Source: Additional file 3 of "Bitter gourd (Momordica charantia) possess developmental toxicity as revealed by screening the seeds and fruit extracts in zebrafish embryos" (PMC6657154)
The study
The authors put live zebrafish embryos, from the eight-cell stage, in serial dilutions of methanol extracts of bitter gourd (Momordica charantia) fruit or seeds. They follow the embryos for several days and score survival, developmental stage, heart, blood circulation and hatching.

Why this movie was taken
It is the control, for comparison with movies of extract-treated embryos. The file is captioned only "control" and the text cites it with the control pictures of the fruit-extract experiment. Those are live embryos at 3 days post fertilization (72 h) given only the solvent, 0.5% methanol (0.1% in one passage). The exact age of this embryo, and whether it had solvent or nothing, are not stated for the movie. It is a single view in transmitted light, without fluorescent marker or labels; greys and dark areas are the embryo's own contrast and pigment. The head is to the left. Frame interval, playback speed and scale are not given; many frames are repeats.

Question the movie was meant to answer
What do the heart, its beating and the blood circulation look like in an embryo not given extract?

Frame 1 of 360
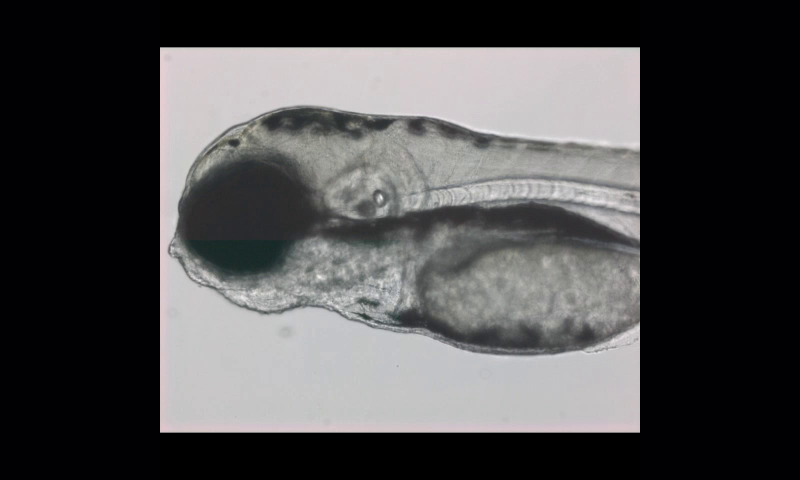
This is a zebrafish embryo out of its chorion, whose heart and circulation serve as the extract-free standard for judging embryos given bitter gourd extract. The heavily melanised eye, the ear with its otolith, the vacuolated notochord, the pigmented melanophores and the jaw tissue forming below the eye fit an age of roughly three days. A large yolk still feeds it.

The heart lies ventrally, between the jaw and the front of the yolk. In zebrafish of this age, venous blood enters the atrium, passes through the atrioventricular canal to the ventricle, and leaves through the bulbus arteriosus to the pharyngeal arches, head and dorsal aorta. Pacemaker cells at the venous inflow normally drive about two to three beats per second (PMC2664803, PMC7554775). Because oxygen still diffuses in passively, an embryo can survive for days without circulation (PMC7969590), so heart defects can be scored in live animals.

Here the body is straight and the pericardial region is slim, its ventral wall running smoothly onto the yolk. A failing heart often lets fluid swell this cavity, and no such oedema is evident. The chambers are hard to separate from overlying tissue, and a single frame cannot show beating or blood flow; those need the frames that follow.

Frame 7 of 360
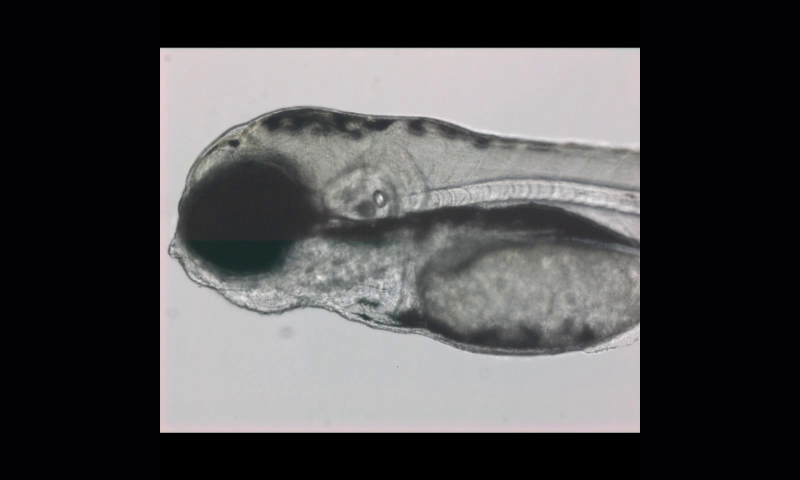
The embryo is holding still, and no contraction of the heart can be made out over these few frames. The tissue between jaw and yolk keeps its mottled texture, the pericardial wall keeps its slim outline, and the narrow pale strip separating the heart region from the yolk shows only faint differences, too slight to call systole or diastole. No blood cells can be followed in any vessel.

This does not mean the heart has stopped. At a normal rate of two to three beats per second, so short a run, of unknown duration and with many repeated frames, could fall within part of one cycle. The otolith, notochord and melanophores also stay in place, so the trunk muscles are quiet, either from rest or perhaps from anaesthetic, which is not stated. That stillness is useful: rhythmic movement confined to the pericardial region later could be assigned to the heart rather than to body movement.

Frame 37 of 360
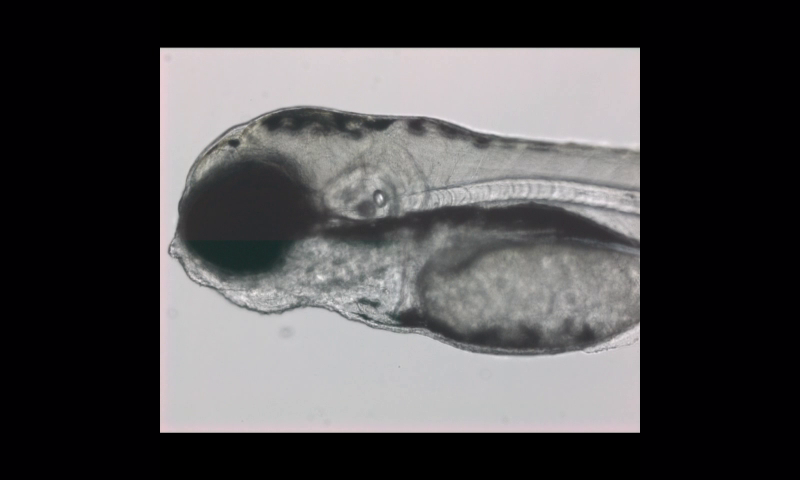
The heart is beating and blood is circulating. A thin wall at the front of the heart, just ahead of the ventral pigment cells, shifts abruptly toward the dorsal side between frames 24 and 30, by about 3% of the eye's diameter. The otolith, notochord and yolk margin hold still, so body movement is not the cause. In zebrafish of this age the ventricle lies forward of the atrium, so this is probably part of the ventricular wall. The edge of the heart region facing the yolk does not travel: it keeps its place while light and dark flicker just in front of it.

Blood cells show as small dark specks that appear in new places in each new picture. They lie in the dorsal aorta and cardinal vein below the notochord, in the intersegmental vessels between the muscle blocks, and in fine vessels of the hindbrain, while the muscle and yolk beside them stay almost unchanged. The pale strip between heart and yolk flickers in the same way. It lies where the common cardinal vein brings blood to the atrium, so it is probably that vein.

Each picture is held for about six frames, so most cells jump too far to be followed and neither speed nor direction can be read. The pericardium remains slim, without visible oedema.

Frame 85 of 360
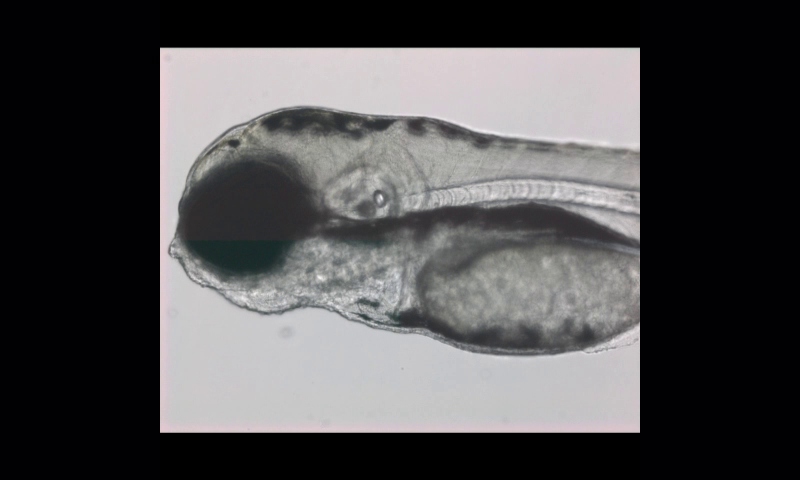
The heart keeps beating in a repeating cycle while the rest of the embryo holds still. The front wall of the heart settles gradually toward the ventral side from frame 42 to about frame 60, stays there until about frame 72, and is back on the dorsal side by frame 84. The whole heart region returns to nearly the same pose after about seven to nine new pictures. Such orderly return fits a regular beat sampled at slowly advancing phases. The pictures are too widely spaced to tell whether the cycle is being shown forward or backward, so contraction and filling cannot be assigned.

Fine dark curved lines above the ventral pigment cells also come and go and are probably chamber walls seen through overlying tissue. The front and rear parts of the heart change brightness oppositely. Because blood is darker than clear tissue, this may be blood passing between ventricle and atrium, though sliding walls could contribute.

The circulation continues: dark blood cells change position in nearly every picture in the aorta, the cardinal vein, the intersegmental vessels and the hindbrain, so the pump is delivering blood to trunk and head. The pericardial outline stays slim, so no fluid is visibly accumulating. The beat rate and output remain unknown because the time between pictures is not given.

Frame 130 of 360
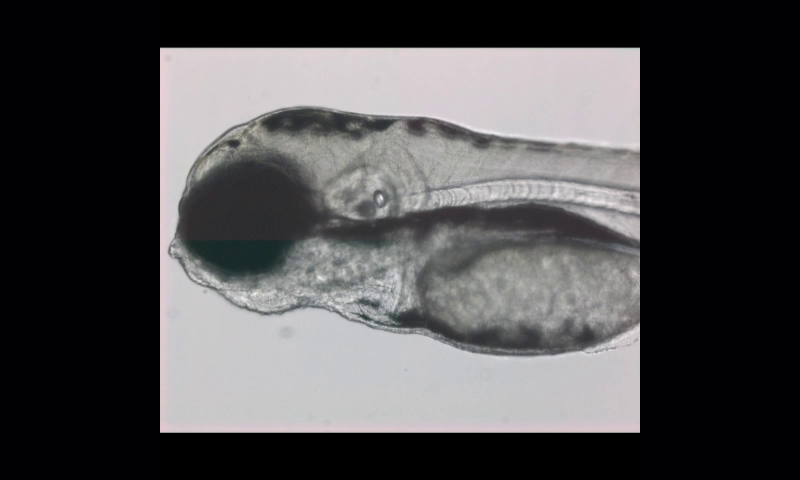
The heart goes on beating. Its front wall stands at the dorsal end of its travel near frames 84, 114 and 132, with ventral positions in between, so the same pose now comes back after fewer pictures than before. Either the beat or the spacing of the pictures has shifted slightly; the movie carries no clock to decide which. The walls keep returning to similar positions, as expected of a chamber that contracts and refills rather than one slowly dilating, but this measures neither the force nor the completeness of each beat.

The front and rear parts of the heart still brighten and darken oppositely. Atrium and ventricle filling in turn would produce this, since in zebrafish conduction is delayed at the atrioventricular canal, but walls moving through focus could look similar, and the pictures are too sparse to give the order.

Blood cells continue to change position along the aorta and cardinal vein, up the intersegmental vessels and in the hindbrain, and the probable common cardinal vein in front of the yolk still flickers as cells pass. The rear edge of the heart region, the ear, the notochord and the yolk front stay in place, and the pericardium stays slim.

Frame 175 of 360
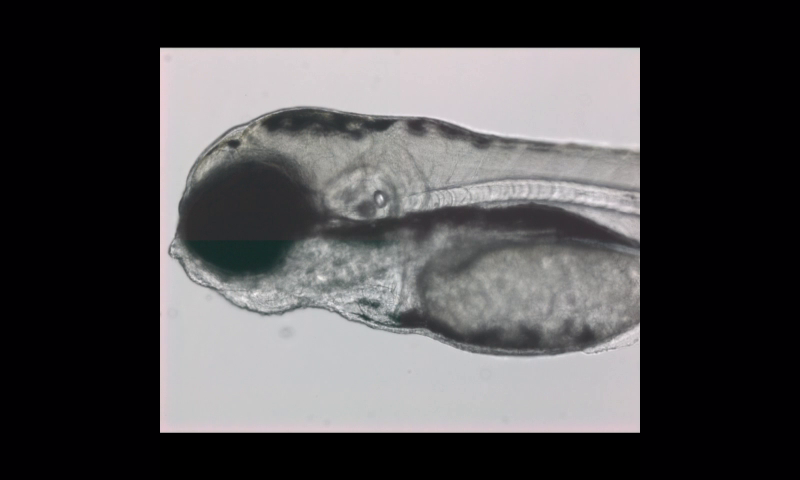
The heart keeps a steady beat against an otherwise still body. Between about frames 138 and 175 every second new picture shows the heart in a similar pose, while neighbouring pictures differ. This alternation lasts over several pictures, as expected when a regular beat is caught at two nearly fixed points of its cycle; an erratic rhythm would have broken it. The number of beats between pictures remains unknown, so there is still no rate.

The outer pericardial wall twitches slightly in time with the heart, by less than 1% of the eye's diameter, while the structures inside move several times more. This probably reflects the two chambers trading volume: as the ventricle ejects, the atrium refills from the veins, so the total volume in the cavity changes little. The front and rear of the heart changing brightness oppositely supports this, but the chambers are not outlined well enough to test it.

Blood cells go on appearing at new positions in the aorta, cardinal vein, intersegmental vessels and hindbrain, so flow persists in both trunk and head. There is still no visible oedema.

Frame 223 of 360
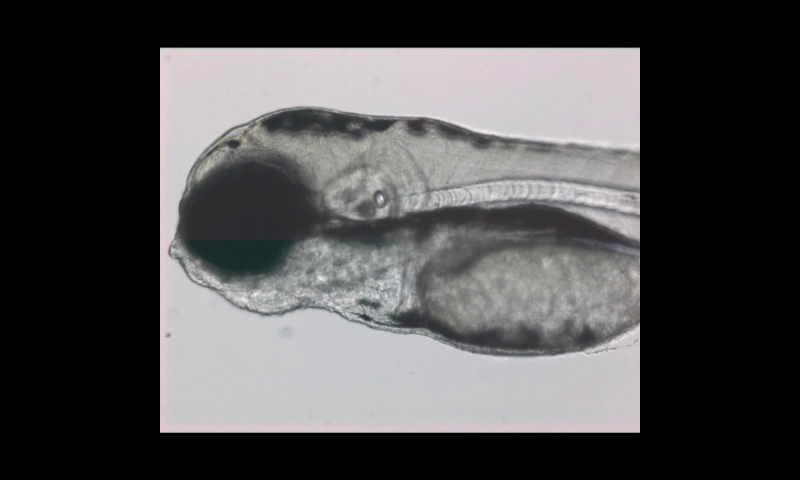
The heart is still beating in the same place and its rhythm looks regular. The front wall reaches its dorsal position at frames 180, 198 and 216, so the same pose returns in every third new picture. The rear edge facing the yolk stays where it was; what changes there is the light and dark of the heart just in front of it.

Venous return now becomes visible. From about frame 210 a dark cell, or a small clump of cells, can be followed in the cardinal vein below the notochord, moving headward from one picture to the next. That is the direction in which this vein carries blood back to the heart. It travels much more slowly than the other cells, which jump too far to follow, so it is perhaps rolling along the vessel wall.

The pale strip in front of the yolk also keeps changing its pattern of dark specks, only loosely in step with the heart. Cells streaming through the common cardinal vein to the atrium would explain this better than a wall merely tugged at each beat. Specks also keep moving in the aorta, intersegmental vessels and hindbrain, and the pericardium remains slim.

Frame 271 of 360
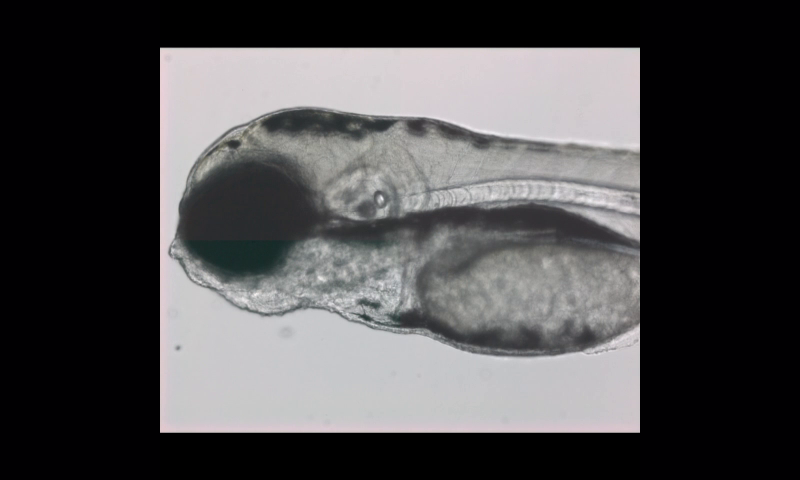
The heart continues its repeated wall movements while the trunk and head stay still. Its front wall is dorsal near frames 240 and 270, and similar poses now return after about five pictures. The front and rear parts still change brightness oppositely, as two chambers passing blood between them probably would.

The slow dark cell in the cardinal vein moves steadily headward from frame 228 to frame 246 and can no longer be picked out by frame 252. Since it was first followed it has covered about a quarter of the eye's diameter, always toward the heart. Other blood cells in the same vein and in the aorta above change places too quickly to be followed, so this slow one is not a measure of the flow.

A beating heart in a motionless body fits what is known of zebrafish: the heartbeat is myogenic, started by pacemaker muscle cells and passed through gap junctions, so it needs no activity from trunk muscle or motor nerves. The body's stillness also means that the moving specks in the vessels are carried by blood flow. The pericardium stays slim, so no oedema is evident.

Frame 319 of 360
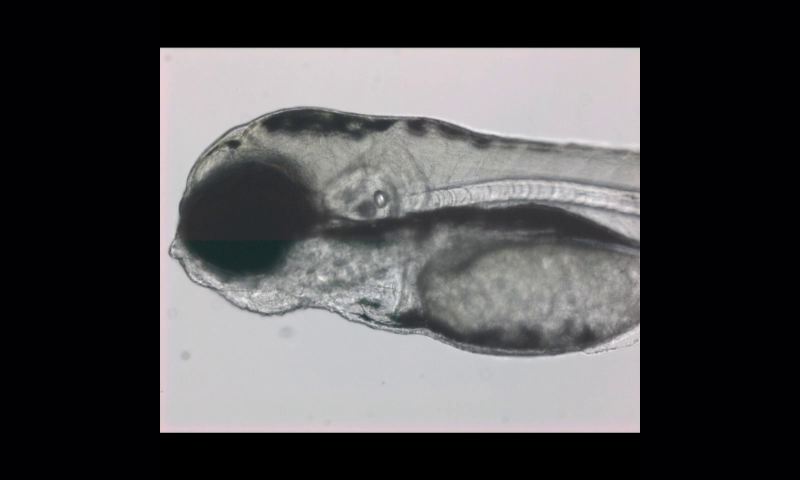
The heart keeps beating and blood keeps moving, so this embryo still shows a working cardiac muscle, an open circulation and a slim pericardium at this late point in the movie. The front wall goes on shifting between dorsal and ventral positions, but the poses no longer recur at one clear spacing. That need not mean an irregular rhythm, because small changes in beat or picture timing would scramble phases sampled this sparsely.

The front and rear parts of the heart still brighten and darken oppositely, though less tightly. Atrium and ventricle filling and emptying in turn would probably produce this, but a wall twisting through focus remains an alternative. The rear edge facing the yolk, the ear, the notochord and the yolk front stay put.

Dark blood cells continue to change position in the aorta and cardinal vein, in the intersegmental vessels, in the hindbrain and in vessels of the lower jaw. The strip in front of the yolk, probably the common cardinal vein, changes as strongly as before. As a control, this supports sustained beating with perfused trunk and head vessels and no visible oedema; it does not give a rate or an output.

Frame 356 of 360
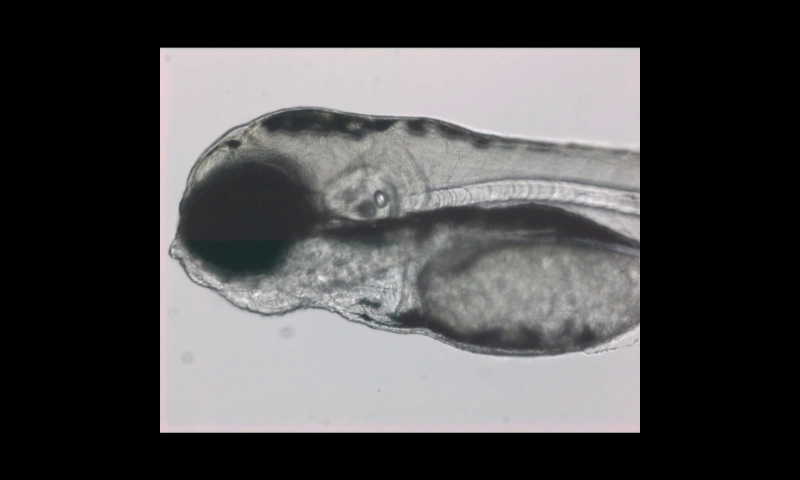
The heart is still beating as the movie closes. Its front wall moves from the dorsal side to the ventral side by about frames 330 to 336 and back to the dorsal side by frames 348 to 354, so one cycle is again spread over about five or six pictures. The heart region changes from picture to picture about as much as in the early part of the movie, although this says nothing about force or rate.

Blood is still flowing. Specks keep changing position in the aorta and cardinal vein, the intersegmental vessels and the hindbrain, and the probable common cardinal vein in front of the yolk still flickers. The ear, notochord and yolk front stay fixed, so these changes belong to the blood and the heart.

The pericardium is as slim as at the start, so no oedema developed while we watched, though a short recording cannot exclude slow fluid build-up. As a control, this embryo shows a beating heart in a slim pericardium, a straight trunk, and blood cells moving through vessels of the head, trunk and venous inflow.

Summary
The zebrafish heart is a two-chambered pump: pacemaker cells at the venous inflow start each beat, the atrium fills the ventricle, and the ventricle ejects toward the gills, head and trunk. In this control embryo, probably about three days old, the heart lies in a slim pericardium between the jaw and a still-large yolk (frame 1). The first two pictures show no clear beat (frame 7), which reflects sparse sampling rather than a heart at rest. By frame 37 a wall at the front of the heart had shifted abruptly, and it went on moving dorsally and ventrally to the end (frame 356). Blood cells were moving too: dark specks changed position throughout in the dorsal aorta and cardinal vein, the intersegmental vessels, the hindbrain and the strip between heart and yolk, which is probably the common cardinal vein. One slow cell or clump could be followed headward in the cardinal vein from frame 210 to 246, the direction of venous return. The otolith, notochord and yolk front stayed fixed apart from a very slow drift, and the pericardium stayed slim.

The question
The movie answers most of the question. Without extract, the heart sits in a compact pericardium without visible oedema (all frames shown), it beats (frames 37 to 356), and blood circulates through head, trunk and venous inflow (frames 37 to 356). In the authors' two extract movies the pericardial region bulges ventrally, so the slim outline here is a useful baseline. The heart returned to similar poses after eight or so pictures early on (frames 37 to 85), every second picture near frames 138 to 175, and every third near frames 180 to 216, which supports a regular beat in those stretches. Each picture is held for about six frames and the time between pictures is unknown, so rate, force, output, blood speed and contraction order cannot be read. One embryo, with uncertain solvent exposure, cannot define the normal range.

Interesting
First, the spacing at which heart poses recurred changed during the movie, from about eight pictures to two, then three, then five or six (frames 37 to 356). A slightly changing heart rate or uneven picture timing would both do this. The change is moderately secure, its cause open; a time-stamped high-speed recording would decide.

Second, the front and rear parts of the heart changed brightness oppositely throughout, while the outer pericardial wall only twitched (frames 85 and 175). Because blood is dark, the chambers may be exchanging blood within a nearly constant cavity. The opposition is secure, the explanation moderately likely, since sliding walls could contribute. Light-sheet imaging of a myocardial reporter such as myl7:GFP with labelled red cells would test it.

Third, one dark cell or clump moved slowly headward in the cardinal vein while its neighbours moved too fast to follow (frames 223 and 271). It may be rolling along the vessel wall, and it could be a red cell, a small clump or a leukocyte; confidence in the movement is good, in its identity low. Red-cell and leukocyte reporters (gata1, mpx) would distinguish these.

